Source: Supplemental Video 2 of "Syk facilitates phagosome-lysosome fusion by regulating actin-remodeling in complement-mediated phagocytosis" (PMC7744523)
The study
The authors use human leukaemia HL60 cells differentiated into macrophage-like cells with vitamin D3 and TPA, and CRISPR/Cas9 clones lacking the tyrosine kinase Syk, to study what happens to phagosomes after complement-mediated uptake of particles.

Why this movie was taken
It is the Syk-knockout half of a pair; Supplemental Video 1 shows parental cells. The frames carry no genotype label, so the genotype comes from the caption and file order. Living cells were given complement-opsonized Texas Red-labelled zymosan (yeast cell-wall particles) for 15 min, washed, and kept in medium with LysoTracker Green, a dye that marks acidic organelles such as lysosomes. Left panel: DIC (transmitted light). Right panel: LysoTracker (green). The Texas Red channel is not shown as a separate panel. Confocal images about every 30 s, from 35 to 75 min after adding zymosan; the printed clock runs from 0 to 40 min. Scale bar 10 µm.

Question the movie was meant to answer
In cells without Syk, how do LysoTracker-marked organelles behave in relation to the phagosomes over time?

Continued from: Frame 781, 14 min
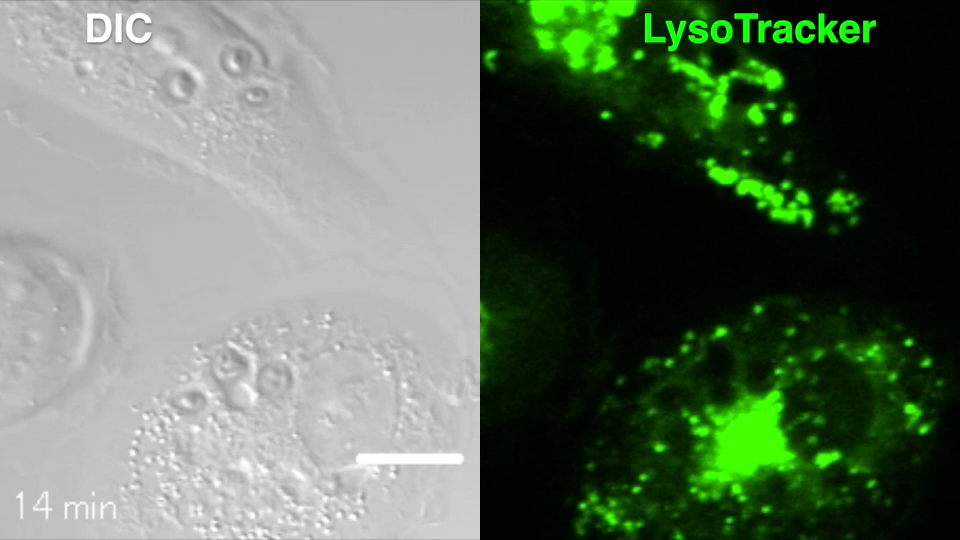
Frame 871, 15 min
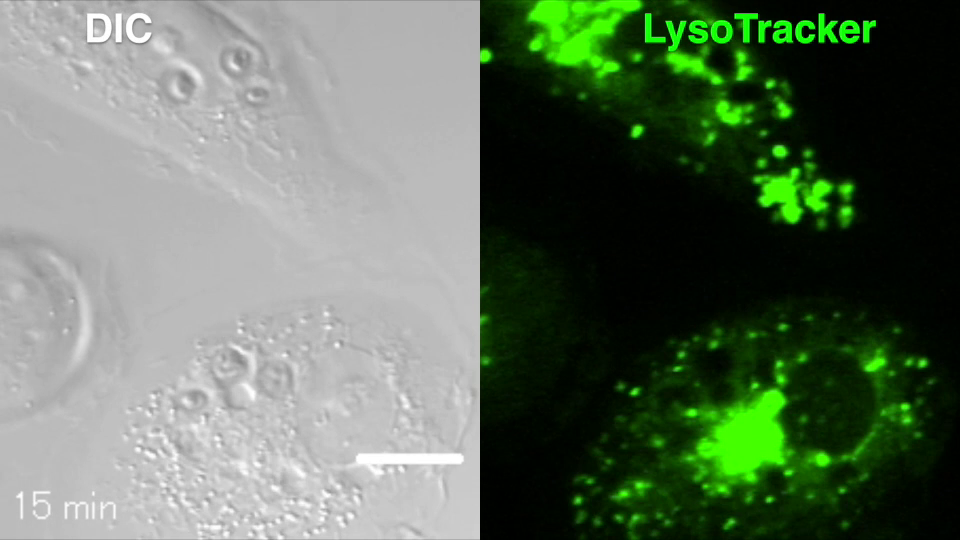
The upper cell sends acidic organelles away from the phagosome they had partly enclosed and packs others near its tip, again treating them as one mobile pool. The row in the extension first gathers into a clump, with a trail of small puncta along the cell margin. It then fuses visually into a branched mass with pointed processes, and about 30 s later shows as separate rounded bodies. That quick reversal favours vesicles pulled together on converging microtubules over lasting membrane fusion.

Meanwhile the phagosome's inner column breaks up. Bodies sit briefly on its tip-facing side, then some line the outer margin between it and the clump, probably in transit. By 15 min only patchy contacts remain and the lumen is dark. The neighbouring phagosome's dark hole is now bordered on two sides, without a closed ring.

In the lower cell, the nuclear edge sharpens in LysoTracker as the third phagosome's hole becomes less distinct, suggesting a focus shift rather than delivery. The larger phagosome stays unringed.

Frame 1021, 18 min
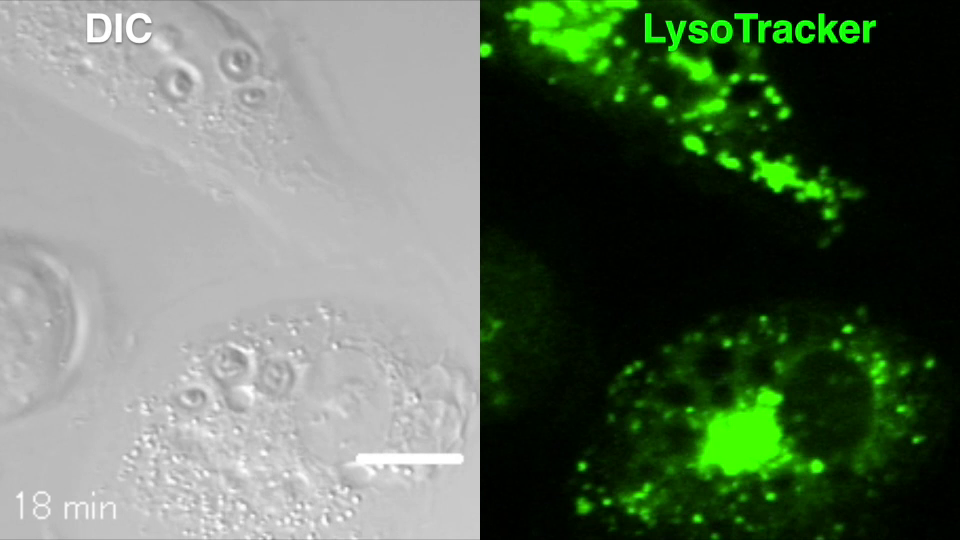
The upper cell now spreads its tip cluster back along the extension, while a long-lasting contact at the smallest phagosome gives way to a different set of organelles. The cluster stays densely packed for about 2 min, so it holds together better than its earlier quick break-up suggested, then stretches into a chain along the cell margin. Puncta accumulate between it and the phagosome, probably through inward dynein-driven movement opposed by kinesin.

A thick acidic body stays beside the phagosome's inner, tip-facing edge until about 17 min, then appears as a short rod slightly away from it. Such persistence favours docking or tethering, but the departure shows it was reversible. By 18 min small separate puncta line the far and outer edges, and the lumen is still dark, so delivery remains unproven.

In the lower cell, three likely phagosomes are now dark holes, none ringed, although the perinuclear cluster lies close by. The weakly stained neighbour shows a curved acidic line near 16 min and a short bent one at 18 min, both at the edge of view, so its tubules probably continue outside the field.

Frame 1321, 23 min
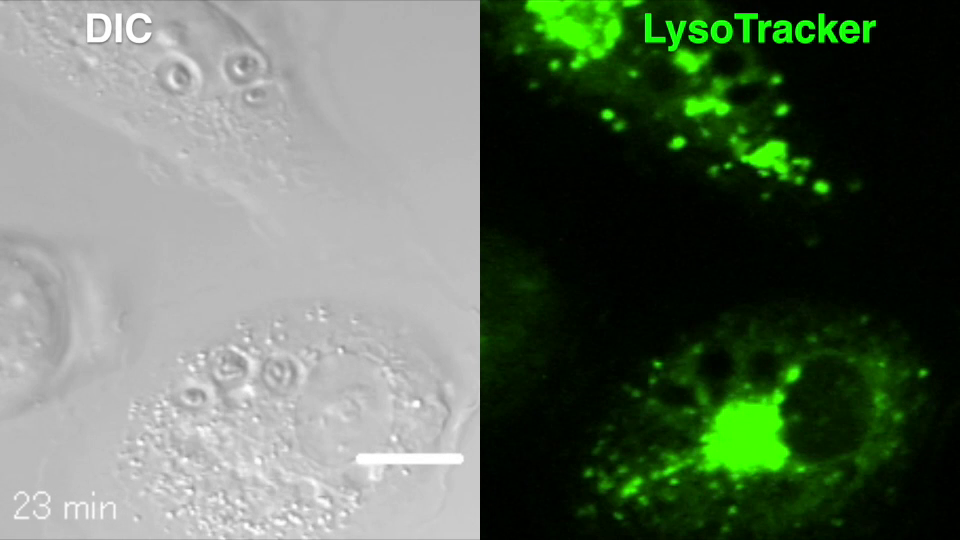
The upper cell sorts its mobile acidic pool into two groups. The chain along its extension draws together within about 2 min, briefly reaches back toward the tip at about 21 min, and is compact again by 22 min, as expected if dynein and kinesin pull against each other. In the last minute the clump then moves about 1.7 µm closer to the smallest phagosome, so dynein has probably begun to win. Bodies between this clump and the phagosome mostly clear, while others form a thick mass near the phagosome's inner, tip-facing edge that persists from about 20 min. Meanwhile puncta along the far edge thin out. One outer-edge punctum keeps its place throughout, suggesting that some contacts are tethered for minutes, unless different vesicles occupy the same site. The lumen stays dark, so persistent contact still brings no visible delivery.

In the lower cell, the perinuclear cluster extends a projection between the nucleus and the adjacent phagosome. By 23 min a separate body remains there, without forming a rim. A row of puncta points to the cluster, supporting microtubules converging on it. Peripheral puncta fade as the nucleus and dark phagosomes sharpen, so focus may contribute.

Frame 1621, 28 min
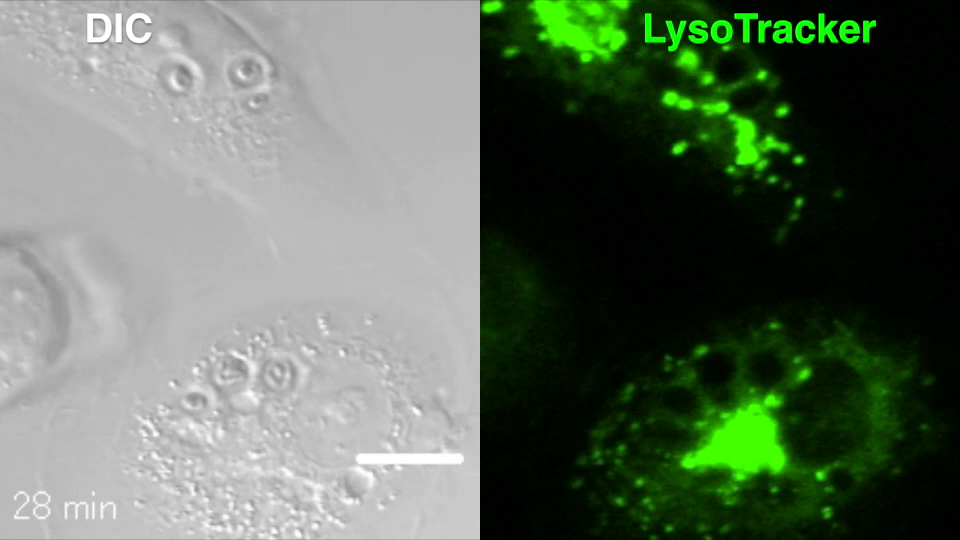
The upper cell draws its extension cluster about 3 µm toward the phagosomes while leaving a few vesicles behind. The cluster stays clumped until about 27 min, then becomes a column some 4 µm long whose near end reaches the tip-facing side of the smallest phagosome. Dim puncta gather nearer the tip and finally line up back toward it, consistent with net dynein pull along a shared microtubule route. The thick mass near the phagosome's inner, tip-facing edge also lasts until 27 min, then spreads into a beaded row, so even this minutes-long association does not become a closed rim.

Two puncta along the outer and far edges keep nearly the same places throughout, strengthening the case for some tethered contacts. The lumen remains dark, so stable contact still shows no visible delivery.

The lower cell's perinuclear cluster becomes more compact, while its three phagosomes stay dark and unringed. A smooth, round body about 2.5 µm wide below the nucleus has been present in DIC since the start, and its LysoTracker-dark hole, clear in the first minutes and then blurred, is distinct again from about 26 min. It is probably a persistent non-acidic vacuole, perhaps a macropinosome, returning to focus.

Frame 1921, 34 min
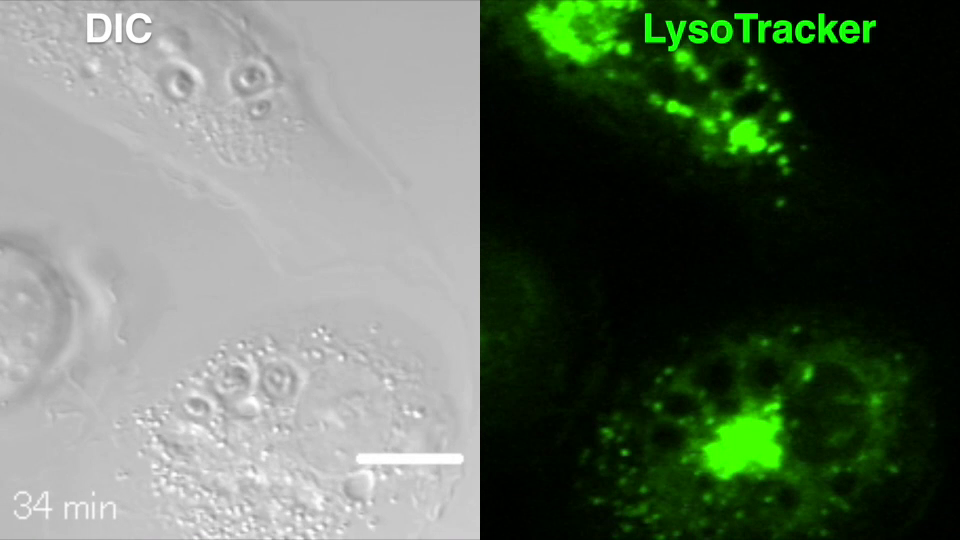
The upper cell draws most of its remaining bright acidic organelles out of the extension and packs them against the phagosome region. The column's near end first pulls back as it rounds into a clump, within 1–2 min; the clump then closes by roughly 1 µm and by 34 min nearly touches the tip-facing edge of the smallest phagosome. Dim vesicles left near the tip briefly align behind the clump at 32 min, then dwindle to one, as expected if dynein pulls them inward, though some may have left focus.

The outer-edge punctum still holds its place, supporting tethering. The beaded row persists until about 33 min and then thins, while the line between this phagosome and its neighbour breaks into separate puncta. The lumen stays dark, so about 69 min after zymosan addition, proximity has brought no visible acidification there.

The lower cell's perinuclear cluster loses its side projection and becomes blockier, again without rimming a phagosome. Additional dark holes and faint signal across the nucleus suggest a focus shift.

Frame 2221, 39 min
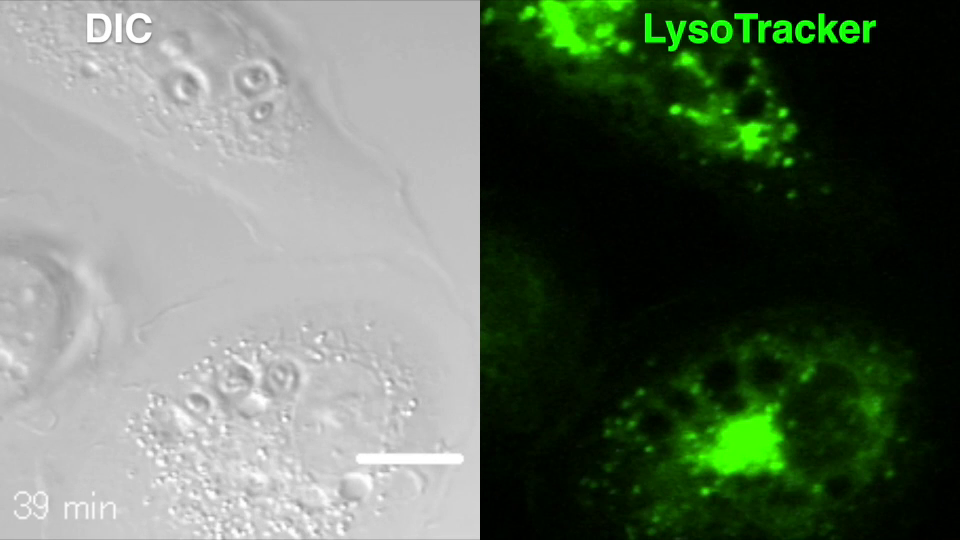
The upper cell now holds its extension-derived cluster in place beside the smallest phagosome, so the inward run has ended without turning into engulfment of that phagosome. Over about 5 min the cluster makes no clear net advance, ending as a knot with short projections ringed by separate puncta. Balanced motor pulls or local anchoring could explain this; the cell's largest acidic mass still lies farther along, beyond the phagosomes, so the cluster has stopped short of it. The cluster's bright area also shrinks, but signal falls across both cells, so bleaching, dye loss or focus may account for that. Acidic puncta keep coming and going in the extension, and several dim ones lie there at 39 min, so kinesin-driven outward traffic probably persists.

An outer-edge contact is still present, and the lumen remains dark about 74 min after zymosan addition. The lower cell's perinuclear cluster rounds slightly, and its phagosomes stay unringed. Without Syk, then, these cells still show acidic-organelle movement and prolonged proximity, but no visible stable rim or acidification. In the companion movie of parental cells, zymosan phagosomes do gain rims and fill with LysoTracker, so dye exclusion by the particle is an unlikely explanation for these dark interiors.

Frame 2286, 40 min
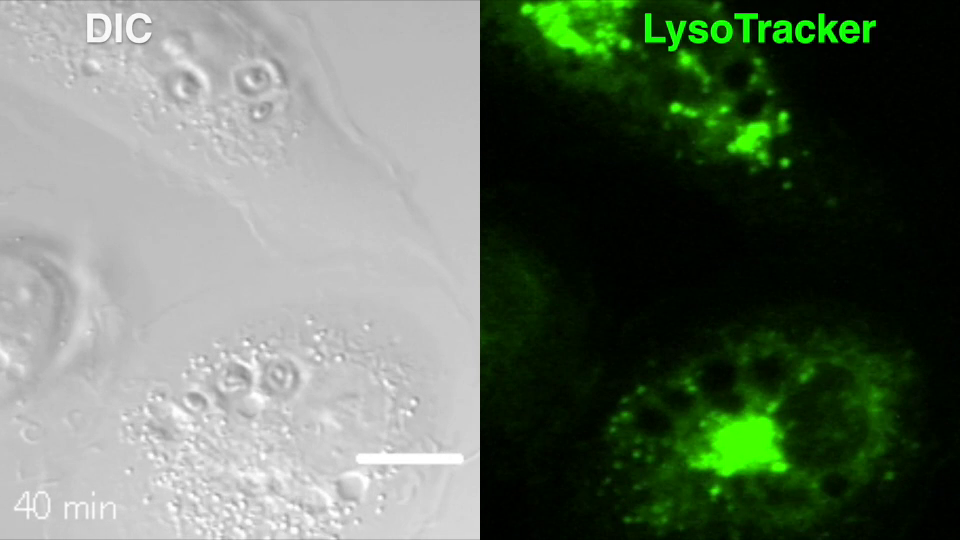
The upper cell keeps its extension-derived cluster anchored beside the smallest phagosome while the organelles within it rearrange. Over the last minute or so the spiky knot loses its short projections and becomes a smoother, oblique body, one end lying close to the phagosome's tip-facing edge. A change this fast with no net travel fits vesicles jostling where microtubules converge better than lasting fusion into one lysosome. An elongated body on the inner side resolves into beads, suggesting it too was aligned vesicles. Puncta along the outer side largely hold their places, again consistent with tethering, while dim ones in the extension still shift or vanish.

The lower cell's perinuclear cluster stays put, and its phagosomes remain dark and unringed. At about 75 min after zymosan, then, these Syk-deficient cells show motile acidic organelles and close, sometimes prolonged contact, but no stable closed rim or visible luminal acidification. A block at docking or fusion is plausible, but this movie alone cannot establish it.

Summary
After complement-mediated uptake, macrophages normally mature phagosomes by docking and fusing acidic vesicles with them. In these cells, Syk-deficient according to the caption, acidic organelles stayed motile from about 35 to 75 min after zymosan addition. The upper cell moved one pool back and forth between its phagosomes and tapering end, probably through opposing dynein and kinesin pulls, while its largest acidic mass stayed beyond the phagosomes at the edge of view. Organelles gathered near the phagosomes by 5 min and nearly surrounded the smallest visible one at about 7 min. They left much of its edge by 8 min, returned at 10–11 min, formed their most complete patchy ring at about 12–13 min, and had opened it again by 15 min. From 18 min the extension cluster contracted and re-extended, then moved about 5 µm inward between 22 and 34 min and stayed beside this phagosome until 40 min. Some outer-edge contacts seemed to last for minutes. The lower cell kept a dense juxtanuclear cluster, probably around the microtubule-organizing centre, close to its phagosomes without enclosing them. Throughout, the likely phagosomes remained LysoTracker-dark inside.

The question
Without Syk, LysoTracker-marked organelles approach phagosomes, contact them and sometimes linger, but form no lasting closed rim and produce no visible luminal acidification. The upper cell's frames at 7 and 12 min show close but unstable surrounds, 18 min shows reduced contact, and 40 min shows a cluster next to a dark phagosome. The lower cell's dark phagosomes at 18 and 40 min agree. The parental movie (Supplemental Video 1) behaves differently: one zymosan phagosome, dark at the start, is rimmed by about 1 min, full of LysoTracker by about 4 min and still full at 40 min, and two others in a second cell gain rims and diffuse signal by about 26 min. Dye exclusion by zymosan is therefore an unlikely cause of the dark interiors here. The Candida pair points the same way: the yeast interior brightens to saturation in the parental cell (Supplemental Video 3) but hardly changes in the Syk-knockout cell (Supplemental Video 4). This fits a role for Syk between contact and stable fusion or acidification, and in other macrophage work Dectin-1-dependent Syk activity was needed for fungal phagosomes to fuse with lysosomes [PMC5964189]. Limits remain: each movie shows only a few cells, zymosan identity is inferred from DIC, brief fusion could fall between images, LysoTracker reports acidity rather than membrane fusion, and its signal dims over this movie, although the phagosomes were dark even at its brightest.

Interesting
1. The weakly stained neighbour has thin acidic lines from about 3 to 12 min that lengthen, branch, form a loop and then shift out of the edge of view. They are probably lysosomal tubules, suggesting that tubulation does not require Syk (moderate confidence). LAMP1 imaging at seconds resolution, with nocodazole or Arl8 depletion, would test this.

2. In the upper cell, a larger phagosome comes closer to the smallest one, with centres about 5 µm apart at 0 min and 3 µm by 23–40 min. Both shift toward the tapering end, the larger one farther. This could reflect transport, tethering or cell reshaping (the approach is fairly clear, the cause uncertain). Three-dimensional tracking of labelled zymosan with membrane and microtubule markers would distinguish these.

3. The lower cell's smooth, LysoTracker-dark body below the nucleus, about 2.5 µm wide, is visible in DIC from 0 min and still there at 40 min, though blurred for part of the time. It is probably a persistent non-acidic vacuole or macropinosome (low confidence about identity). Fluorescent dextran uptake, a ratiometric pH probe and Rab5/LAMP1 markers would help identify it.

